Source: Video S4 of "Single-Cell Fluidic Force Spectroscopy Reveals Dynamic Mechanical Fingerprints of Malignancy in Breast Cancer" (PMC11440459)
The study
The authors compare the mechanics of human MDA-MB-231 breast cancer cells with unaltered (WT), lowered (shCx43) or raised (Cx43D) levels of the gap junction protein connexin 43. They measure adhesion with FluidFM, a force microscope whose hollow cantilever can hold a cell by suction.

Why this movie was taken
It documents a force measurement on a parental WT cell within a cluster, meaning adherent to at least two neighbours; other movies use isolated cells or the other two lines. It is a single bright-field view with no fluorescent marker. Cells were plated on plastic about 24 h earlier and kept at 37 °C. The cantilever has an 8 µm aperture. By protocol it approaches a chosen cell at 1 µm/s, pauses 5 s in contact under negative pressure, and is then retracted. No clock or scale bar is visible in the two frames supplied; frame interval and playback speed are not stated.

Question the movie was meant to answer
How do a targeted clustered cell and its neighbours respond to being held and pulled by the cantilever?

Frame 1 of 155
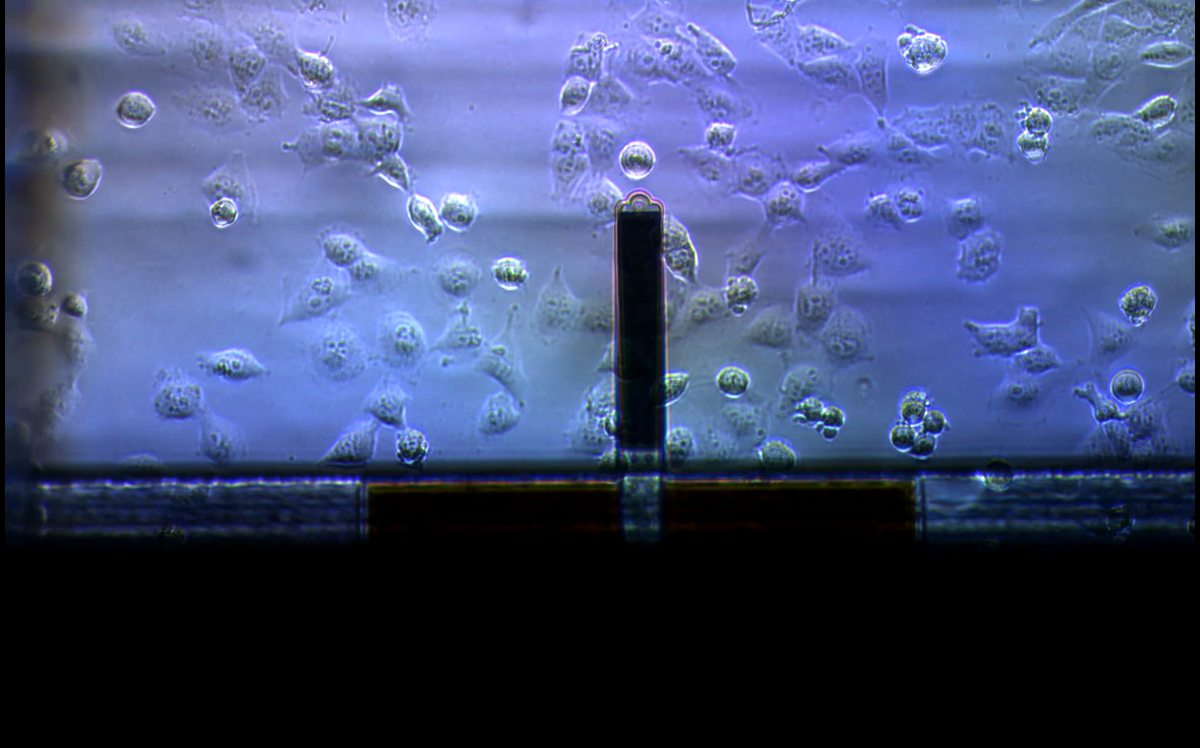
These human MDA-MB-231 breast cancer cells form a sparse, patchy layer in which each cell is held in two ways: to the plastic and, where cells touch, to its neighbours. From other work, integrins grip matrix proteins on the dish and couple to actomyosin, which spreads the cell and keeps it under tension. This mesenchymal-like line has little E-cadherin, so its cell-cell contacts are probably weaker than epithelial junctions, with other cadherins and connexin 43 channels contributing. Connexin 43 docks between cells and also links to the cytoskeleton, so its level could affect both adhesion and stiffness. Suction will grip one clustered cell from above, and retraction will load both sets of attachments, testing whether they yield and whether neighbours are pulled along.

About a day after plating, many cells are well anchored: they are flat, polygonal or spindle-shaped, with thin margins and tapered processes, some reaching adjacent cells. Others are round and refractile, so are weakly spread; they could be dividing, dying or poorly attached, and bright-field cannot separate these. The cantilever tip lies among cells, near a round one and a small group, but no cell is visibly deformed. The target and whether contact has begun remain unclear.

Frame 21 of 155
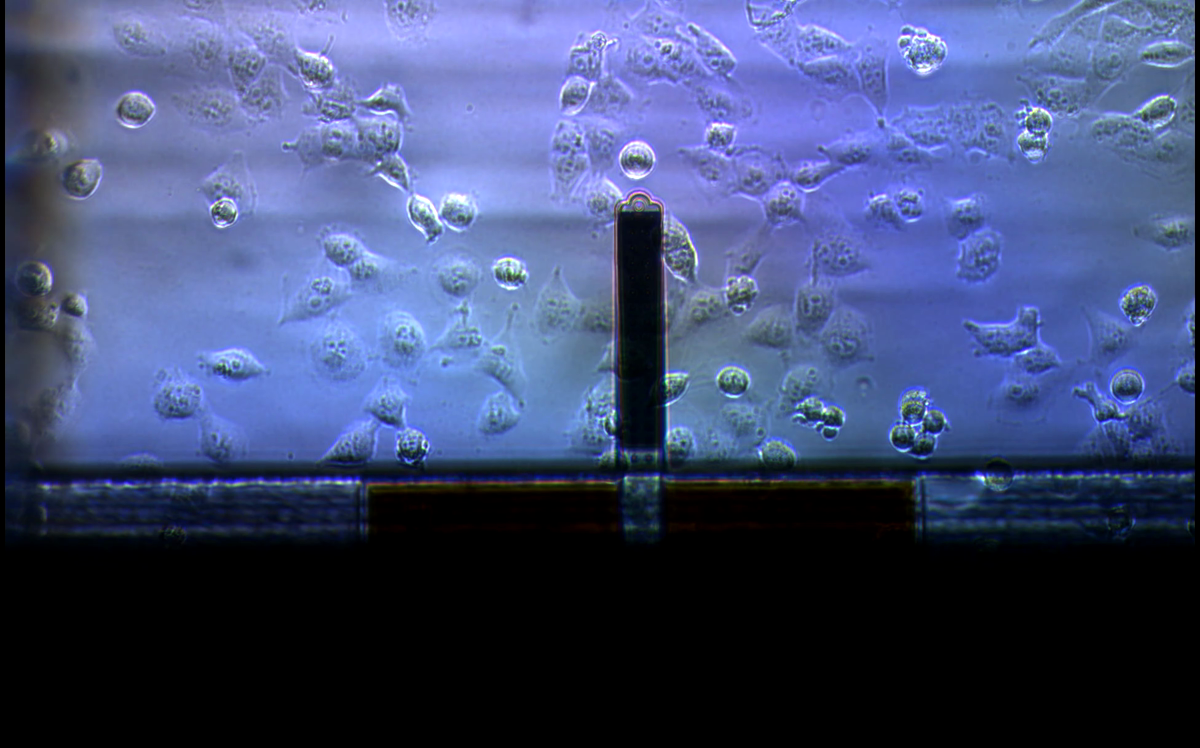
The cells stay in mechanical balance over this interval. Those around the cantilever tip keep their outlines and positions, as do spread cells and contacting groups farther away, so neither the attachments to the plastic nor those between cells are visibly loaded. The round cell just ahead of the tip is a useful check: it is probably among the more weakly held, yet it is not drawn toward the aperture. Any suction is therefore too weak or too localised to move it, or has not been applied.

The tip could still be descending, or could already rest on a cell during the pause. Motion along the viewing axis shows poorly here, and the cantilever hides whatever lies beneath it, so a small local indentation or membrane pull cannot be excluded. The lack of spreading or crawling probably means only that the interval is short compared with the minutes these cells usually need to remodel their adhesions.

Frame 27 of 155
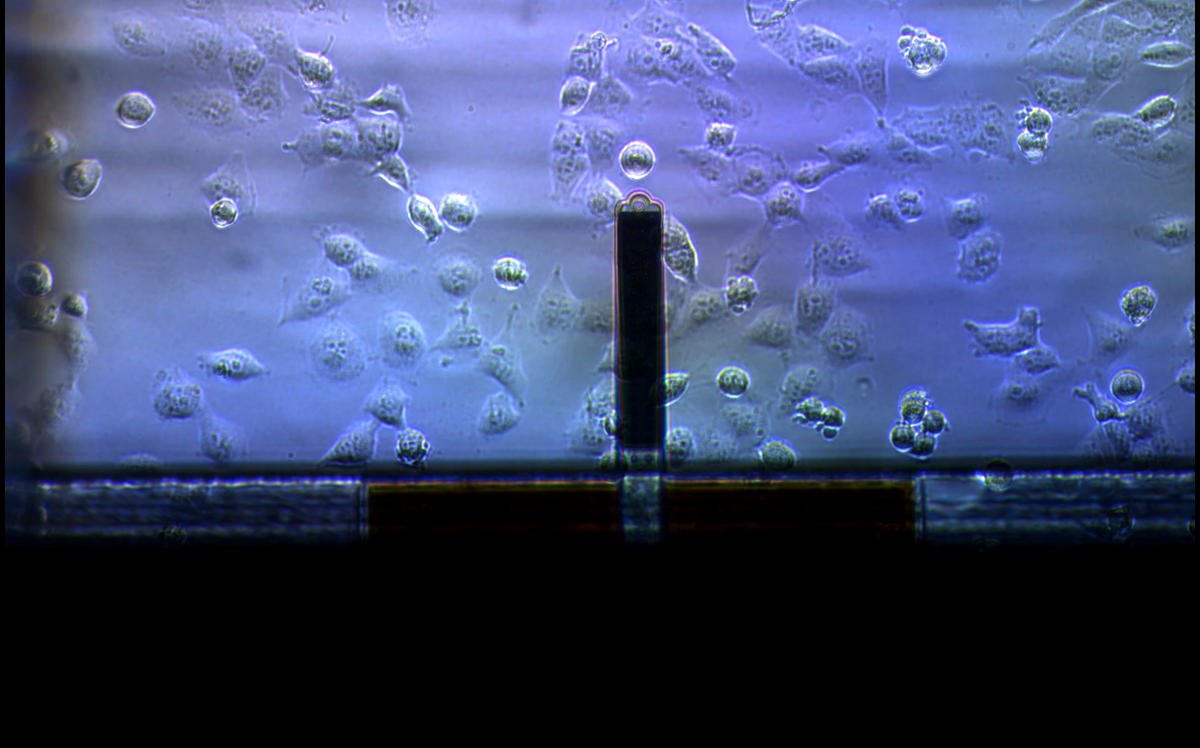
The cells still show no mechanical response. Those bordering the tip, the likeliest cluster neighbours of whichever cell is targeted, keep their margins and spacing, as do contacting pairs well away from the cantilever. If a cell were already being pulled hard, its exposed edges or thin processes would be expected to shift toward the tip, with connected neighbours stretching too, and none does. This favours a stage before substantial retraction, although force carried entirely within the hidden cell, or pulling mainly upward, could escape notice.

The unchanged spread cells also serve as a baseline: no general retraction or rounding accompanies the cantilever's presence, so a later change confined to the tip could more confidently be attributed to the pull. The stillness cannot yet tell us how strong the attachments to the plastic or between cells are.

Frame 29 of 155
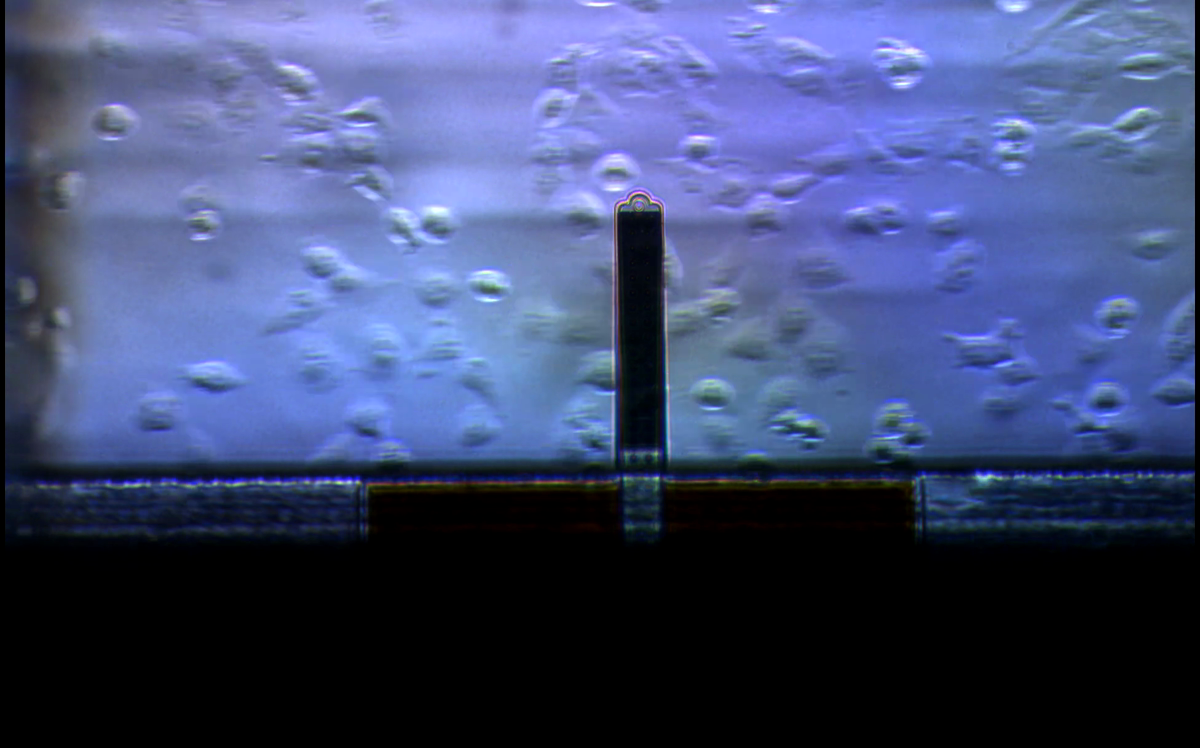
The cells are being carried together with the dish, rather than migrating or yielding to a pull. Spread cells, rounded cells and contacting pairs all shift by about the same amount in the same direction while the cantilever stays put, so the operator is probably repositioning the stage. Their softened margins and lost processes reflect motion and probably defocus, not retraction of adhesions.

The move is informative about attachment. The round cell ahead of the tip and the cell beside it keep their spacing from neighbours and travel with the rest, so neither is tethered to the cantilever. No cell visibly lags or stretches toward the tip, although one beneath the shaft could be missed. The round cells stay in place on the plastic, but a brief, gentle move hardly tests their grip. The earlier suggestion that the tip might already be resting on a cell now looks less likely; target selection or alignment fits better.

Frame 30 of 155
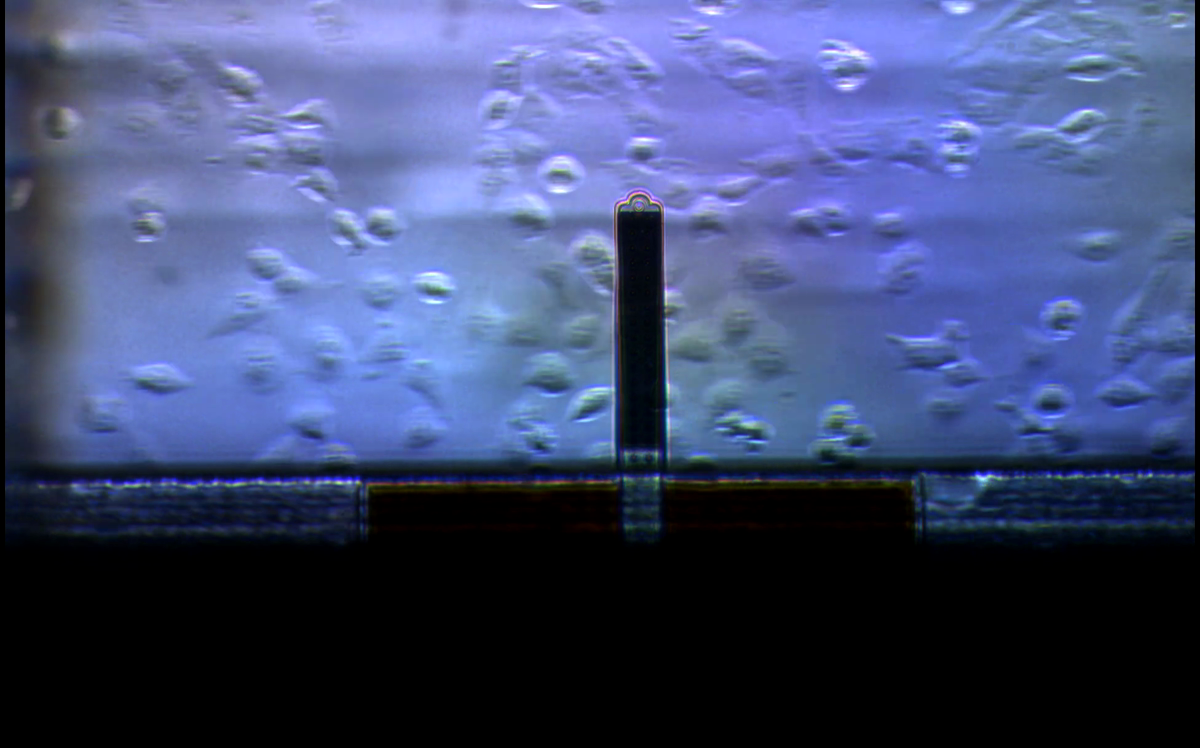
The cells are still being carried passively with the dish, and the move now uncovers those that the cantilever was hiding. Spread, round and contacting cells all shift together by about one cantilever width, with spacing and shape preserved, which neither migration nor a local pull would produce.

Several cells emerge from beneath the shaft, including a tapered one and a small contacting group. They show no stretching toward the tip or loss of contacts, so the concern that a gripped cell was hidden there is largely removed. The spot that lay under the aperture a frame ago appears to be bare plastic, strengthening the case that no cell was held then.

Even poorly spread round cells stay in register, so their attachments withstand the gentle drag of the move, far less than a suction pull. The round cell formerly ahead of the tip has been carried aside and was probably not the target; cells now near the tip are candidates.

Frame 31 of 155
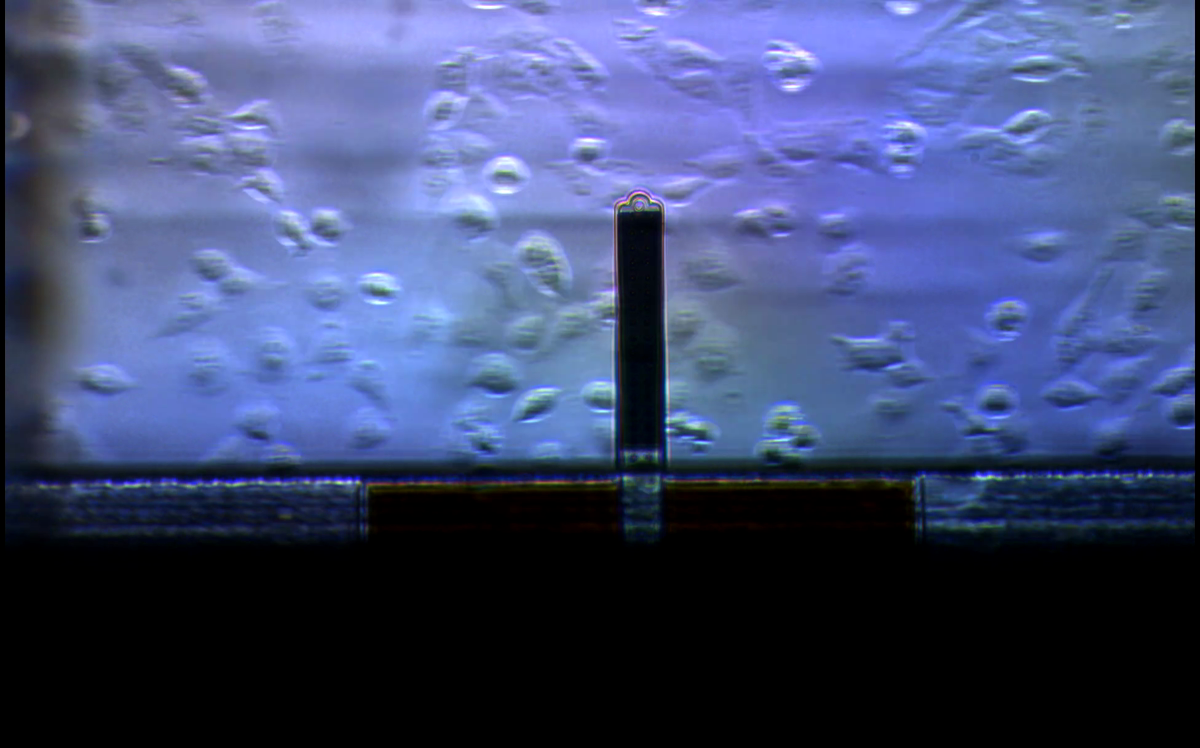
The cells are still riding passively with the dish, again by about one cantilever width, with no sign of an active response. Round, spindle-shaped and grouped cells keep their spacing and outlines.

Cells are now passing beneath the cantilever: some emerge from one side of the shaft while others slide under from the opposite side. None that can be followed is smeared, rolled or displaced relative to its neighbours, so the cantilever is probably riding above even the taller, rounded cells. That makes contact or suction unlikely at this stage.

A large oval, granular cell, partly hidden before, is now fully exposed with a smooth, intact margin. It could be one unusually large, perhaps multinucleate cell, or two tightly pressed together; bright field cannot tell.

A compact cell that was in the open beside the shaft a frame ago has just gone under the tip. Before the move it touched a flat cell and an elongated cell, which now lie just ahead of the tip, and reached a tapered cell on its other side. With several contacts it is a plausible clustered target, although the stage may not have stopped.

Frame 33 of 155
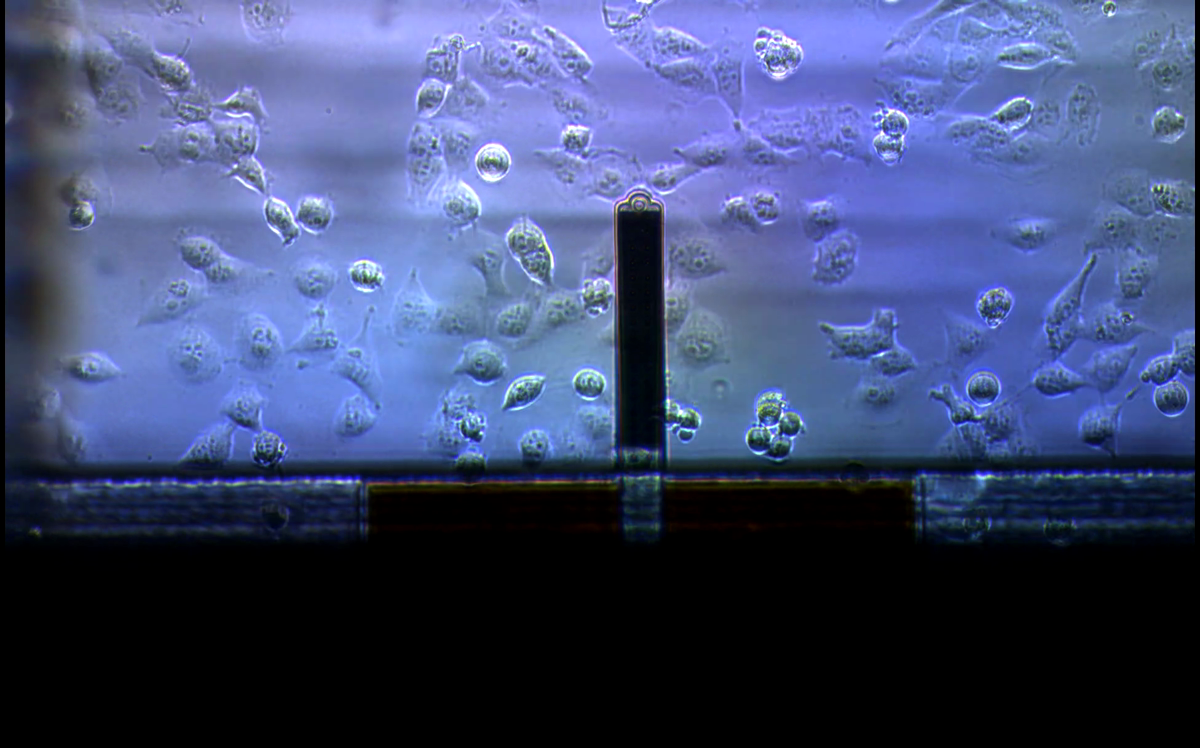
The cells are still carried passively, but the dish has slowed to small steps, first sideways and then along the cantilever's axis, with all cells keeping register. Fine alignment before approach is the likely explanation.

Slowing also reveals the cells' shapes: thin lamellae, tapered tails and fine bridges between neighbours are visible again. Their softening was therefore largely motion blur rather than retraction, and both anchorage and cell-cell contacts survived the move.

The large oval cell now shows two rounded compartments within a closely fitted outline, favouring two tightly pressed cells, perhaps recent daughters, although a binucleate cell remains possible. Several lobed, refractile clumps could be clustered round cells or blebbing, dying ones.

The final step along the axis centres the aperture on the compact cell, now hidden, so it is the likely target. Its neighbours remain in view: a flat cell and an elongated cell just ahead of the tip, a tapered cell beside the shaft and a spread cell on the other side. None bends toward the tip, so there is no sign of suction or pulling yet.

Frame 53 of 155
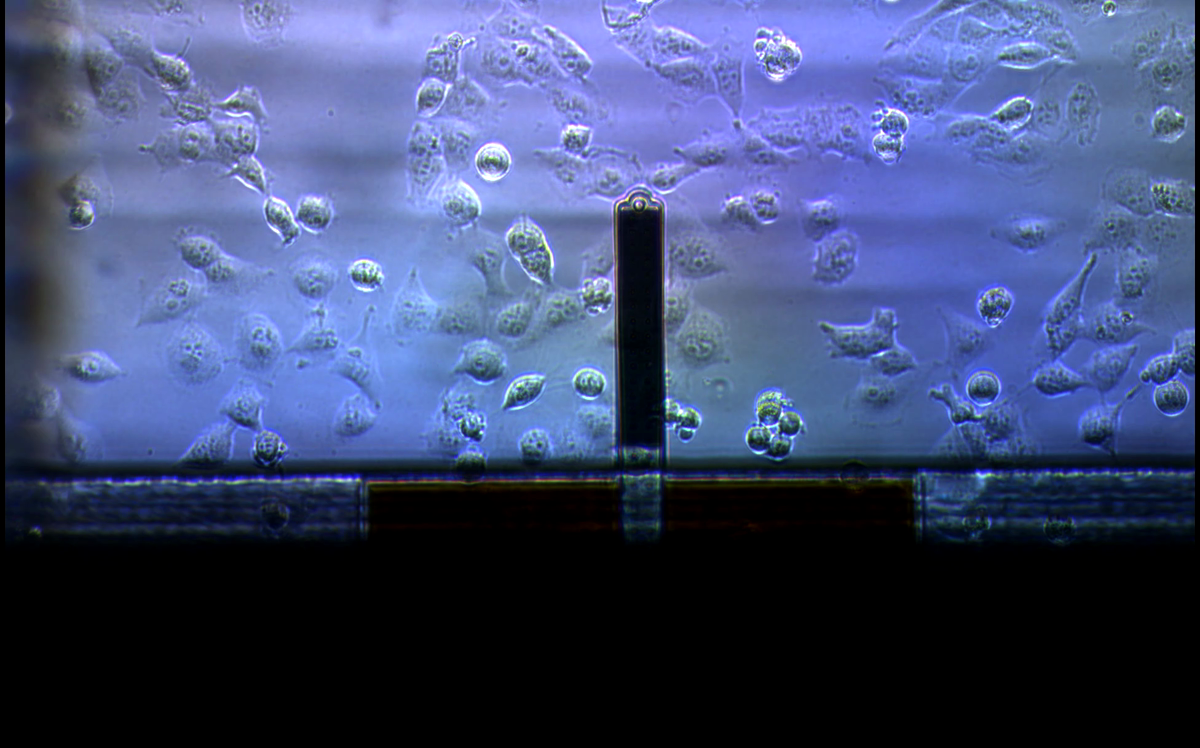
The covered cell is probably now in contact with the cantilever. As the dish comes to rest, within about four frames of the last step, the tip's outline sharpens markedly and its bordering fringes thicken, as if it came down into the plane of the cells. Around frame 46 the aperture changes again, and its centre stays slightly brighter afterwards. That could be a small change in height or bending, or the start of suction drawing cortex toward the opening; bright field cannot separate these.

The neighbours carry no detectable load. The flat and elongated cells ahead of the tip keep their margins and their links to cells farther away. A cell pressed gently from above can deform its cortex locally while its adhesions to plastic hold its edges in place, so vertical loading of the target could stay hidden under the tip.

The two-compartment cell and the rounded cells are unchanged as well, so there is no visible progress through division or death, and the interval is probably short relative to those processes.

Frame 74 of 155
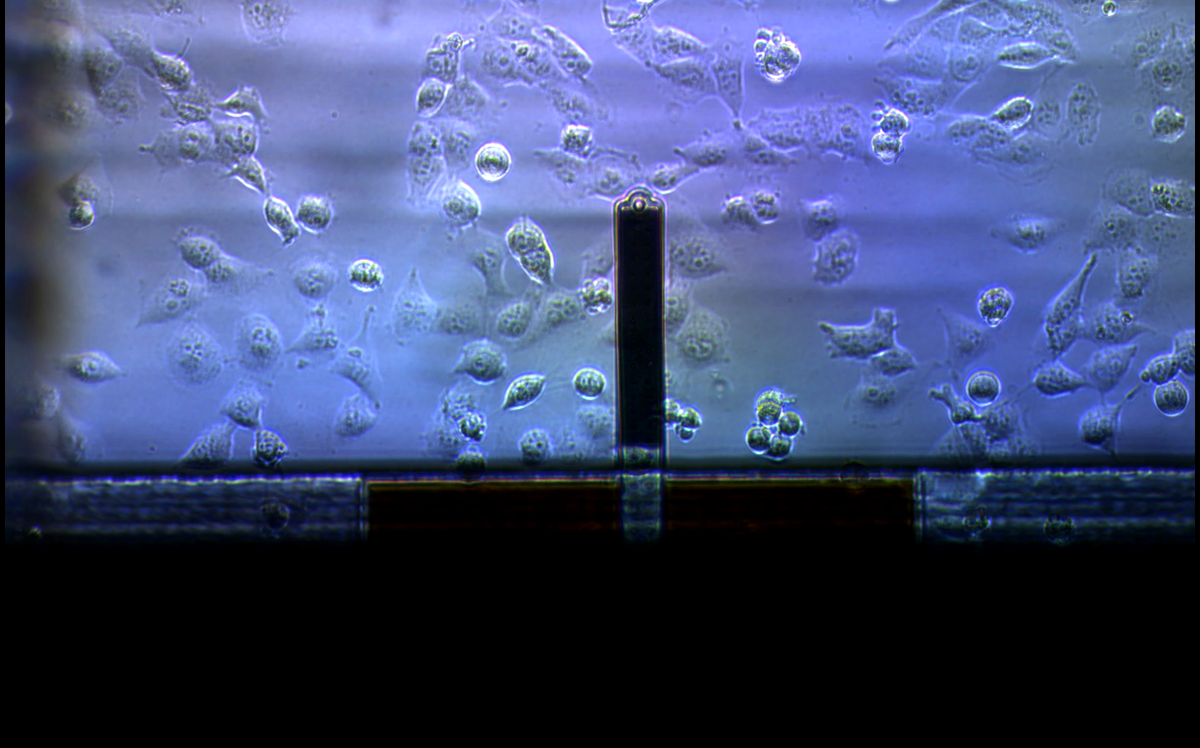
The cells did not visibly change, so any force on the group at the tip is still too small, or too local, to move its neighbours. The spread and elongated cells flanking the aperture hold their margins and contacts throughout, and the thin process linking the elongated cell to the group beyond neither straightens nor shifts. A strong pull should show there early, because a slender cell bridge deforms more easily than a well-anchored cell body.

The tip's appearance is also steady, which gives no support to an approach in progress. A stationary hold, either just above the cells or in light contact during the suction pause, would fit equally well. In contact, the membrane and cortex could be drawn slightly into the 8 µm aperture while integrin adhesions hold the cell's edges, and this view would probably miss it. Rounded cells elsewhere neither flatten nor divide, so the interval is probably short for those processes.

